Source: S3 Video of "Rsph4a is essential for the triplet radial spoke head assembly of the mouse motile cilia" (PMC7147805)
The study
The authors compare wild-type mice with Rsph4a knockout mice to ask what Rsph4a, a radial spoke head-related protein linked to human primary ciliary dyskinesia, does in motile cilia of the trachea, brain ependyma and oviduct. They use high-speed imaging of live cilia, cryoelectron tomography and immunofluorescence.

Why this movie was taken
It is the wild-type control for ependymal (brain) cilia, to be compared with knockout cilia. Ependymal tissue was dissected at postnatal day 21 into culture medium and mounted under a cover glass. Single panel, transmitted halogen light, 60× water-immersion objective, high-speed CMOS camera; no fluorescent marker, so grey levels show only light transmitted through the tissue. The methods give 500 frames/s acquisition for ependymal cilia, for 5 s; the caption gives 20 frames/s, probably playback speed. The file has 500 frames, which would be about 1 s if none were skipped (unsure). The stated pixel size is 0.082 µm for full camera images; whether it holds for this small frame is unsure. No clock or scale bar is visible in the frames supplied.

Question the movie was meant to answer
How do ependymal cilia move in a wild-type mouse?

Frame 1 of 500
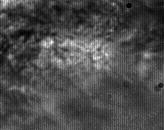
The wall of a mouse brain ventricle is lined by ependymal cells, each carrying a tuft of motile cilia that, in the living brain, helps move cerebrospinal fluid. By postnatal day 21 these tufts are normally mature and their beating is aligned across neighbouring cells. Inside a typical 9+2 cilium, dynein motors slide the outer microtubule doublets past one another. Linkers and the basal anchorage turn this sliding into bending, while radial spokes, whose heads face the central pair, help decide which dyneins pull and when. That control is thought to keep the beat in a plane, as a back-and-forth stroke. Rsph4a belongs to the spoke head, so this wild-type tissue sets the reference for path, rhythm and coordination against which knockout cilia can be judged.

At this instant the cilia are caught at one unknown phase of their cycle. The fine, mottled, streaky texture across the middle of the tissue is probably a crowd of overlapping cilia refracting the transmitted light, above or beside blurrier ependymal tissue. Individual shafts and cell borders cannot be traced securely. One frame cannot show whether the cilia are beating or in which direction; rapid, repeated changes confined to this textured zone would be the evidence.

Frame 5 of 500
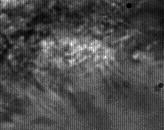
The cilia are beating: within four frame steps, about 8 ms if every frame from 500 per second was kept, the tufts change shape while the dark round spots and much of the tissue around them stay in place. That rules out drift of the whole sample and points to motor-driven bending. In the central tuft, thin oblique lines emerge from the mottled texture, probably shafts or small bundles turning into alignment and focus. Below and to the left, streaks swing from nearly level to a steep slant, and on the far side a bright spot moves steadily toward the central tuft, either bunched ciliary tips or a particle carried by fluid.

Motion therefore extends beyond the textured zone I first singled out, into what I took for blurrier tissue. Ependymal cilia commonly beat at tens of hertz or somewhat less, so this is probably only part of one cycle. Dynein-driven sliding is presumably producing these bends, but power and recovery strokes cannot yet be told apart, and no reversal establishes a planar path.

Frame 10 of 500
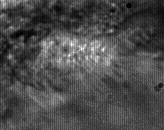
The cilia have carried their bends into another part of the stroke, and two groups now show signs of reversal. On the far side, the bright spot stops advancing on the central tuft, stretches into a curved streak and draws back. This favours a bundle of cilia bending and straightening over my earlier alternative, a particle carried by fluid. Below and to the left, the steep streaks flatten partway, as if those shafts were swinging back.

In the central tuft, the oblique shafts break up into bright dots, a pattern that changes little over the last three frames. Perhaps the shafts have swept aside, exposing the cell surface or cilia seen nearly end-on, near a turning point. Fine shafts along its edge are still changing angle, so neighbouring groups may be out of phase.

Switching between opposing sets of dyneins would explain such reversals. The interval, about 10 ms at 500 frames per second, shows no complete cycle, so rhythm and planarity remain open.

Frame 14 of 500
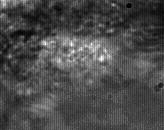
The lower-left cilia now show a bend within their shafts. They first form nested arcs, steep along one part and nearly level toward a bright end that is probably their bunched tips. That end draws back toward the left over about three frames, before the arcs break into separate spots and a faint, nearly level streak. The shafts are probably turning out of focus or fanning apart. This weakens my earlier reading of the flattening as a reversal, since a bend passing along the shaft would also flatten its outer part. Dynein sliding that is active in one segment and restrained in another could curve a cilium this way.

On the far side, oblique streaks give way to parallel, nearly level lines, so those shafts are changing angle together. In the central tuft, thin oblique shafts reappear briefly and dissolve again, while a bright spot at its far edge strengthens and edges inward, perhaps another bundle. Some dots hardly move and may mark the cell surface. The shaft reappearance could involve different cilia, so it gives no beat period.

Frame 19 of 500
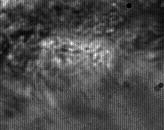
The lower-left cilia reverse their slant in about five frame steps, roughly 10 ms at 500 frames per second, so a large part of a stroke fits in this interval. Sharp parallel shafts first rise toward the central tuft, then pass through nearly level and finally tilt the other way. The blurrier streak below them turns in the opposite sense, through nearly upright, to a similar final slant. These may be two bundles out of phase, or outer and basal parts of the same curved cilia with sliding active at different levels; focus cannot separate the two.

At the far edge of the central tuft, the bright spot draws out into an oblique bar and then breaks up, which supports a bundle of cilia changing alignment. Beyond it, the parallel lines fade and a bright spot appears again on the far side. That might be the start of another cycle, but only a repeated inward movement would give a period.

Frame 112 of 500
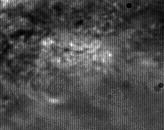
The ependymal cilia are still beating after five or six more strokes, with the tufts and surrounding tissue essentially in place, and they now give the first usable periods. In the lower-left group, a curved bundle with a bright end draws back toward the left and breaks up. Oblique shafts then sweep toward the central tuft and fade, and the same arc with its bright end returns after about 17 frame steps. At 500 frames per second, that is roughly 33 ms, or 30 Hz, so the dyneins complete their alternating cycle in that time.

At the central tuft's far edge, shafts extend outward to a bright tip, then withdraw into a cluster of bright ends, and this edge needs about 18 steps, nearer 27 Hz. The two groups therefore run at different paces rather than sharing one. Around frame 12 the central tuft gathered its ends about five steps after the lower-left arcs peaked; now it does so about two steps before them, so the lower-left group has gained nearly half a cycle.

The lower-left group looks curved in one phase and straighter in another, as unequal power and recovery strokes would produce. Overlapping bundles and focus could also contribute, so planarity remains unproven.

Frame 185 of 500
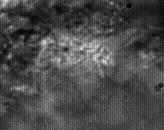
The ependymal cilia sustain their rhythm: after roughly four more beats, the lower-left group again completes a cycle in about 17 frame steps, near 30 Hz if the movie keeps 500 frames per second. The tissue stays in place, so dynein activity still turns over regularly, without visible slowing.

Within this beat, blurry, fairly straight shafts fan across from the left and become long oblique streaks. They then curve into arcs with a bright end, which draws back leftward and breaks into short streaks. An extended sweep followed by a curved return suggests power and recovery strokes, although neither half looks clearly faster, and overlapping bundles keep this tentative.

The central tuft's lower edge extends shafts as the lower-left arcs form, then gathers bright ends about four steps after those arcs peak, and a straight bundle aligns briefly beyond the tuft at nearly the same time. Near frame 112 the tuft led the arcs by about two steps, so it has fallen behind by about a third of a cycle. The present closeness is a moment in that slow drift, not evidence that fluid coupling holds the groups together. Planarity remains unproven from this view.

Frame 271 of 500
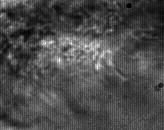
The ependymal cilia keep beating strongly, and the surrounding tissue holds its place. About half the recording now shows no loss of rhythm. The lower-left group again straightens into long oblique shafts, gathers into arcs with a bright end, then draws that end back leftward, still in about 17 frame steps (30 Hz at 500 frames per second).

At the central tuft's lower edge, a thin shaft, perhaps one cilium or a small bundle, extends outward while the lower-left arcs draw back. It then curves near its outer end as bright ends gather at the tuft. That curved outer part suggests dynein sliding unevenly distributed along the axoneme, as a travelling bend requires. The tuft now gathers its ends about ten steps after the lower-left arcs peak, against about four near frame 185, so the slower tuft has gone on falling behind and the two are in nearly opposite parts of the stroke.

Beyond the tuft, another group passes from straight shafts to an arch as the lower-left arcs peak. This group repeats only every 19 to 20 steps, near 25.5 Hz, so that match is also passing. Planarity remains unproven.

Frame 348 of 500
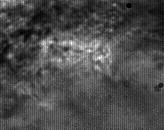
The ependymal cilia keep their rhythm past two-thirds of the recording. The lower-left arcs with their bright end return after 16 to 17 frame steps, whereas the central tuft's edge has averaged nearer 19 in this stretch. This is not speeding up: the lower-left group has kept about 30 Hz and the tuft about 27 Hz throughout, if 500 frames per second holds.

Within the beat, the central tuft sends long, nearly straight shafts obliquely past its lower edge while the lower-left group fans out. The shafts then fade, and bright ends gather at the tuft's edge as the lower-left group curves. After passing through opposite phases, the two groups are thus almost in step again. Beyond the tuft, a straight bundle bows into an arch a few milliseconds before the lower-left arcs peak. Because this third group is slower still, near 25.5 Hz, the small delay between groups is a momentary arrangement and does not support a metachronal wave running across them.

Straight extension followed by curved withdrawal now appears in several groups, strengthening the power-and-recovery reading. No sustained rotation is evident, but planarity cannot be proved.

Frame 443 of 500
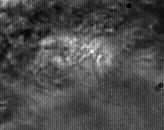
The ependymal cilia still beat without slowing as the movie nears its last tenth, and neighbouring tufts have slid apart in phase again. Just before frame 348, the central tuft gathered bright ends at its edge while the lower-left group curved. Now the central tuft extends its shafts as the lower-left arcs reach their bright-ended stage, then gathers its ends as that group fans into long oblique shafts. The lower-left group has gained a little more than half a cycle on the tuft. It has gained still more on the slower far group, whose straight bundle and arch now come after the lower-left arcs rather than just before the peak.

Slightly different dynein-driven frequencies, near 30 Hz and 27 Hz if 500 frames per second holds, account for this: the lower-left arcs return in about 17 frame steps and the tuft's gathering in 18 to 21 here. The gain has built up gradually over the interval, with no sudden slip between these two groups. Stable beating within each tuft therefore does not require strict locking to its neighbours; any fluid coupling between these groups is probably weak.

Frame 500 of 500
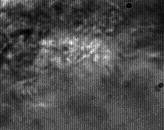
The ependymal cilia finish the movie still beating, and the lower-left group and central tuft have come back towards step. The lower-left bundle fans out, curves into arcs with a bright end and withdraws in about 17 frame steps, still near 30 Hz at 500 frames per second. The central tuft now gathers its bright ends about two steps before those arcs peak, whereas around frame 443 it was extending its shafts in the bright-ended stage. The far group's bright end moves inward and retreats slightly earlier.

This return follows near-alignments around frames 125 and 335, so the groups meet about every 190 frame steps, as frequencies 2.6 Hz apart would make them. The phase gain is gradual, which favours steady drift over repeated slips. Each tuft's dyneins apparently keep their own pace, with fluid coupling too weak to lock them.

Across the movie, wild-type cilia show regular extension and curved withdrawal. Apparent motion within each group runs mostly back and forth along one axis, with only a narrow loop across it, about a tenth as wide as the swing is long. That fits a nearly planar stroke steered by intact radial spokes, but overlapping shafts hide single cilia, one view cannot show the height of the path, and spoke function itself is not visible.

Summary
The ependymal cells keep tufts of motile cilia beating throughout the movie, about 1 s if every frame from 500 per second was kept. In known 9+2 cilia, dyneins slide microtubule doublets, and radial spokes help select which dyneins pull, so sliding becomes alternating bends; none of these parts is visible here. By frame 14 the shafts curve, and by frame 19 the lower-left group has reversed its slant in about 10 ms. This group then repeatedly fans into long, fairly straight shafts, curves into bright-ended arcs and withdraws.

Each group keeps its own pace: one cycle every 16.7 frames in the lower-left group (33 ms, 30 Hz), 18.4 in the central tuft (37 ms, 27 Hz) and 19.6 in the shafts beyond it (39 ms, 25.5 Hz). The lower-left group therefore gains steadily on the central tuft. They are near step around frames 125, 335 and 500, and opposite around frames 30, 215 and 410. No group clearly slows, and the tissue stays in place.

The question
Wild-type ependymal cilia beat rapidly and continuously in a repeating swing, extending fairly straight and returning curved, at roughly 25 to 30 Hz. Rhythm is clear over all 500 frames; bending and reversal are clearest leading to frames 14 and 19. Apparent motion within each group is mainly back and forth along one axis, with a narrow loop about a tenth as wide as the swing is long. The same measure in the paper's Rsph4a knockout ependymal movie gives clearly less one-axis motion. Rat ependymal cilia also beat within a plane, at about 28 Hz at 30 °C [PMC3555703], and mouse cilia lacking another spoke-head protein, Rsph9, rotate irregularly [PMC7382491]. A nearly planar stroke is thus the better reading, but it rests on bundles seen from one direction. Power and recovery strokes are not separable by speed, and the frequencies depend on the uncertain frame rate. One movie of each genotype cannot by itself establish what Rsph4a does.

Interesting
1. Neighbouring groups run about 2 to 3 Hz apart and drift through one another's phase, while opposite parts of the central tuft keep one frequency and nearly constant phase. Cilia of one tuft, probably one cell or a few, may be locked together by close spacing or shared basal anchorage, with fluid coupling between tufts too weak to lock them. In the zebrafish nose, cilia of one cell likewise tend to share a frequency and the tissue divides into frequency patches [PMC9940908]. I am confident of the drift, less of the cause. Marking cell borders, and repeating the recording at several medium viscosities, would test this.

2. The central tuft's period is steady, but its bursts vary in extent from beat to beat, with prominent outer reaches around frames 200 to 215, 320, 440 and 495. Timing may be controlled more tightly than bend amplitude, or different cilia may cross the line or focus. My confidence is low; tracking sparsely labelled single cilia would decide.

3. A few bright dots within the central tuft, notably at its near end, hold their place in almost every frame while shafts beat around them. They could be ciliary bases, surface protrusions or immotile cilia. I am sure they persist but not what they are. Live imaging with a fluorescent basal body marker and a membrane marker would identify them.

